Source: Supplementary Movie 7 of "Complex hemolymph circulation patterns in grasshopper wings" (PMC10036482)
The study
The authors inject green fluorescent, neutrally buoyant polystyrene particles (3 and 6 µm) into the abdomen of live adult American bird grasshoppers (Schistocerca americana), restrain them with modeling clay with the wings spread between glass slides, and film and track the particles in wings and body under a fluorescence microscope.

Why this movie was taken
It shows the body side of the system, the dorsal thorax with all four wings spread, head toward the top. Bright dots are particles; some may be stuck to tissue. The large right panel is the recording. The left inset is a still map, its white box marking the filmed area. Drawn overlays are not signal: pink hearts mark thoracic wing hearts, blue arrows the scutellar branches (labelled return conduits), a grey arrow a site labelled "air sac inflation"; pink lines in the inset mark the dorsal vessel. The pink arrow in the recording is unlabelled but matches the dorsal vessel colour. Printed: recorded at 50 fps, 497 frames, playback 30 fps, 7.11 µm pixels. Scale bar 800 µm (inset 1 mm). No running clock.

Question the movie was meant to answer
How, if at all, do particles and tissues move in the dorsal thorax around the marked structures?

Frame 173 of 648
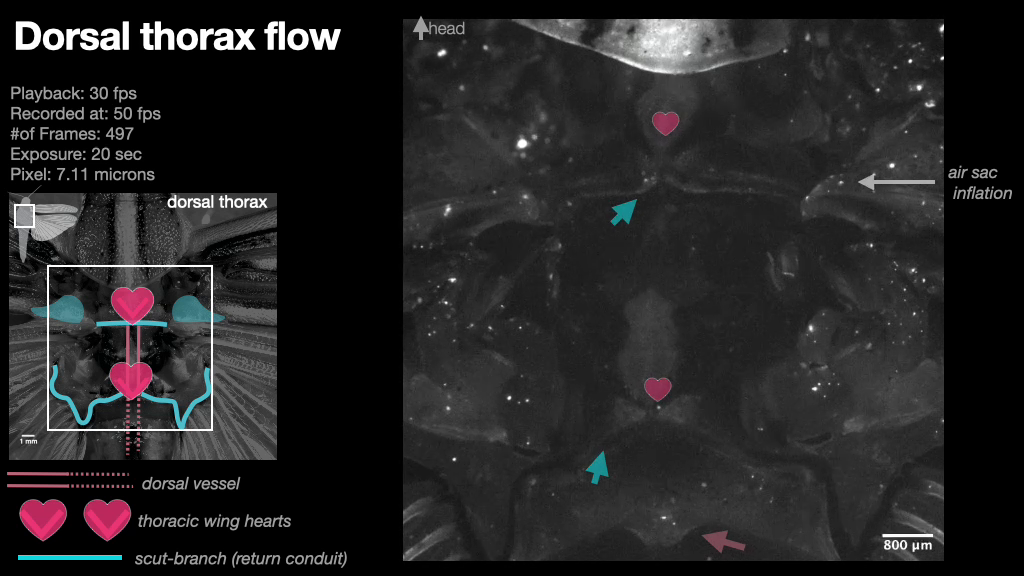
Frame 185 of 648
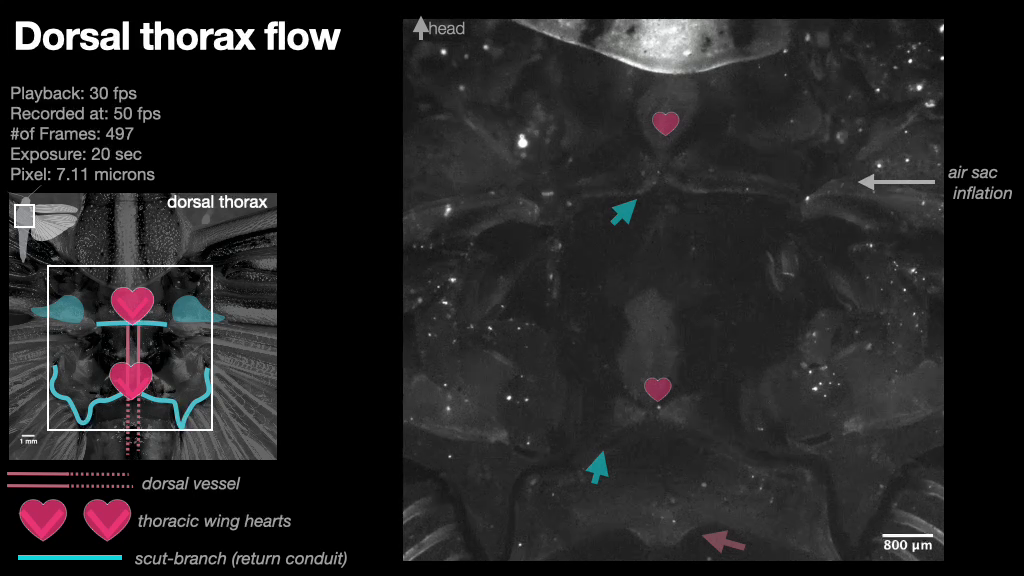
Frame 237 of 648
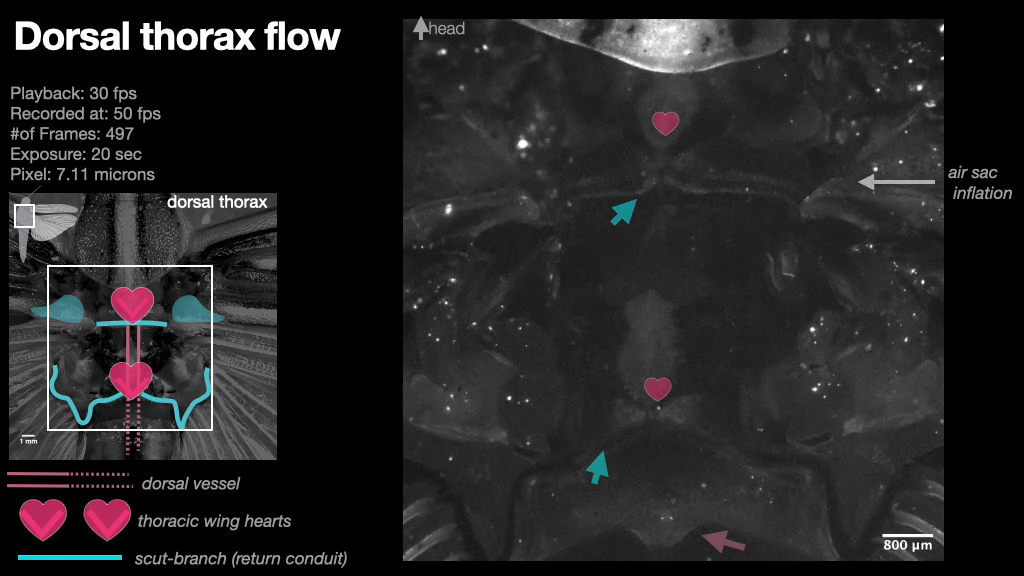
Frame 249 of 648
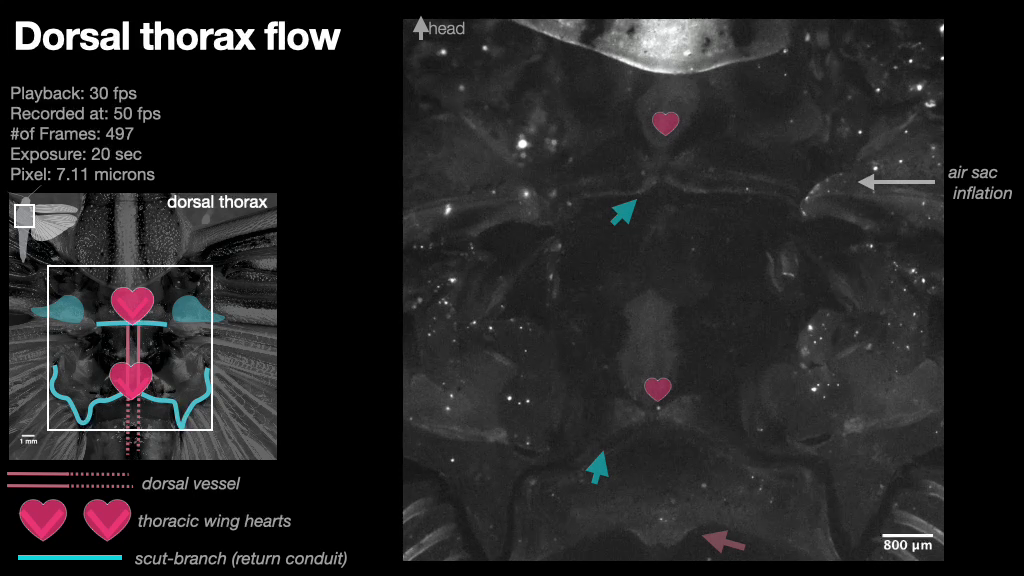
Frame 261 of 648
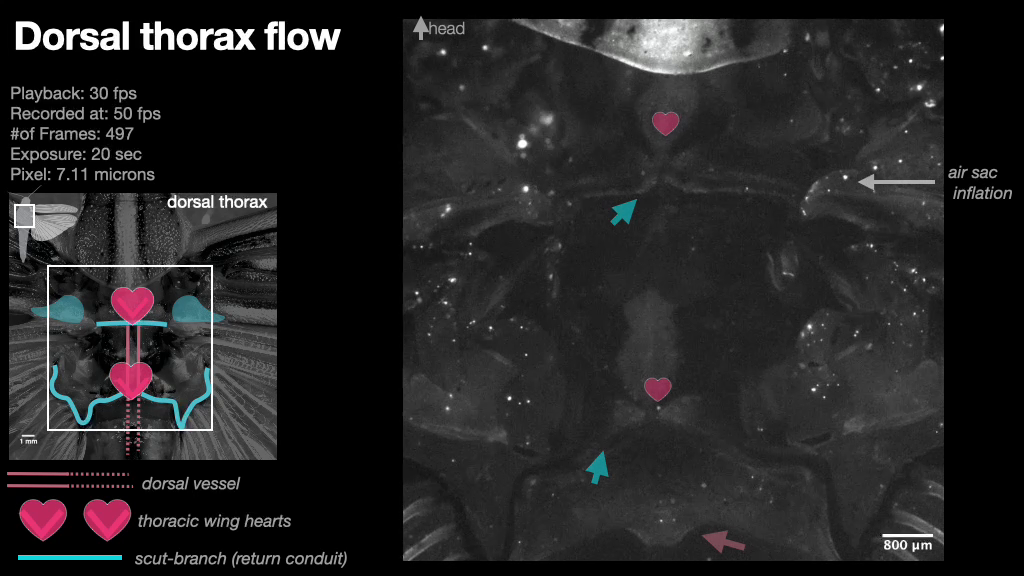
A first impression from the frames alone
Fore and hind return conduits step together for several beats, without drifting apart. Seen: from about 3.6 s the posterior-branch particle surges at the same moments as particles on the opposite-side forewing base. Two independent wing hearts would be expected to drift in phase unless coupled. Inference: one shared driver, such as the dorsal vessel or a body-wide pressure pulse, or two wing hearts locked together. The background marks two separate hearts and does not say they are synchronised.

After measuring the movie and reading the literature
Fore and hind wing drains pulse together
In one grasshopper, tracer particles returning from the forewings and one particle returning from a hindwing surged together in all five beats where both were tracked throughout, about once every 1.2 seconds, the same rate at which the exposed part of the main heart tube moved.

Two limits first. Silencing a wing heart, the deciding test, cannot be done from a movie, and no other movie opened shows both return conduits at once. The result rests on one animal, five shared beats and one posterior particle.

Blood leaving a grasshopper's wings returns through scutellar branches to two thoracic wing hearts, one per winged segment. The first reader saw fore and hind conduits step together and found this surprising, since separate pumps should drift.

The stepping is real. Particles at the right forewing base, in both anterior branches and in the left posterior branch pause, surge, recoil slightly and pause. In 5 of 5 beats the posterior step ends within 4 frames of the anterior one; the mean difference is 0.02 s, below the 0.04 s sampling step. Half-rise times scatter more, from -1.5 to +5.8 frames across tracks, so exact simultaneity is not shown. No drift is detected, though five beats would miss a small one. Synchrony is already present near frame 127, earlier than the reader wrote.

Compression keyframes recur at nearly the beat interval, but surges begin before them, run smoothly through intermediate frames and recoil.

The dorsal vessel is the likely shared clock. Found without reference to the conduits, its tip has a 60.6-frame period, is phase-locked to both sites, and far exceeds control patches. It does not simply lead: one sharp movement comes about 0.45 s before the surge in 7 of 8 beats, another within about 0.1 s of it in 7 of 8. Which is contraction is unknown. Breathing alone is unlikely, because hinge movement nearly stops between frames 270 and 470 while both conduits keep stepping, although some earlier hinge movements fall near beats. One driver and two locked pumps cannot be told apart.

The surprise weakens on reading the paper. It says wing hearts are attached, modified dorsal vessel tissue, and Fig. 1b draws them opening into the vessel. Synchrony is what that anatomy predicts. None of the five figures plots fore-hind timing, and the text declines to relate flow pulses to pump strokes. Pooled values put the vessel at 2.1 Hz and conduits at 0.64 Hz; here they run one to one, near the 0.92 Hz reported for this species' heart. The paper counts velocity peaks, and the vessel shows several change peaks per cycle, which may explain the difference. That last step is inference.

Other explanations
1. Respiratory or body-wide pressure pulse as the only driver (0.07). Against: hinge and air-sac movements are irregular and nearly stop at 270-470 (mean change 1.4-1.9 against 3.2-3.8 before), yet both conduits step at about 295, 355 and 417. For: several earlier hinge peaks (57, 117, 179, 233) fall near beats, so breathing may modulate flow.
2. Two separate oscillators locked to each other (0.15). Timing cannot separate this from one driver.
3. Uncoupled oscillators of near-equal period aligned by chance (0.05). Rigid shifts of the posterior series keep all five lags within 4 frames in 4.1 percent of offsets, given equal period. Five beats would miss a small period difference. The simulated null in a check was badly posed and is not used.
4. Compression or whole-frame movement (0.02). Against: continuous motion, recoil and quiet control patches.
Remaining 0.01: other. Separately, a wave along the vessel: posterior is if anything later, at the sampling limit. A rear-to-front delay is not supported; a fast wave is not excluded.

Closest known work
PMC10036482 (source, opened): nearest. Same movie, anatomy and pooled frequencies. New beyond it: fore and hind conduits in step in 5 of 5 beats, and one-to-one timing with the vessel tip in this animal.
PMC2672055 (opened at passages): same species, abdominal heart by X-ray, 0.92 Hz, close to the rate here; respiratory compressions both in and out of step with the heartbeat; no wing conduits.
PMC4094452 (opened at passages): says auxiliary hearts are in general autonomous and independent of the dorsal heart; cricket ovipositor organs are synchronised by a nerve-cord generator. Coupled accessory pumps are therefore known, in another organ.
PMC6465363 (abstract opening only): hemocoel pressure compartments in a beetle, relevant to the pressure rival.
The mosquito contrast (detached, 3 Hz) is taken from the source paper. Older wing-heart anatomy papers were not found in the open collection.

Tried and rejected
First automatic tracking failed on a filter error; its repeat was noisy for anterior and vessel sites. Unconstrained ridges jumped between tracks and were replaced by ridges guided by eye. The earlier vessel lead of 22.4 frames was searched in windows set from conduit times; a check re-tested it without them, confirmed 7 of 8 early events and also found a second event near the surge, so the claim of a simple lead is withdrawn. Registration at the heart symbols showed no clear contraction. The simulated null in a check is discarded. Movies 1 and 6 could not test the claim.

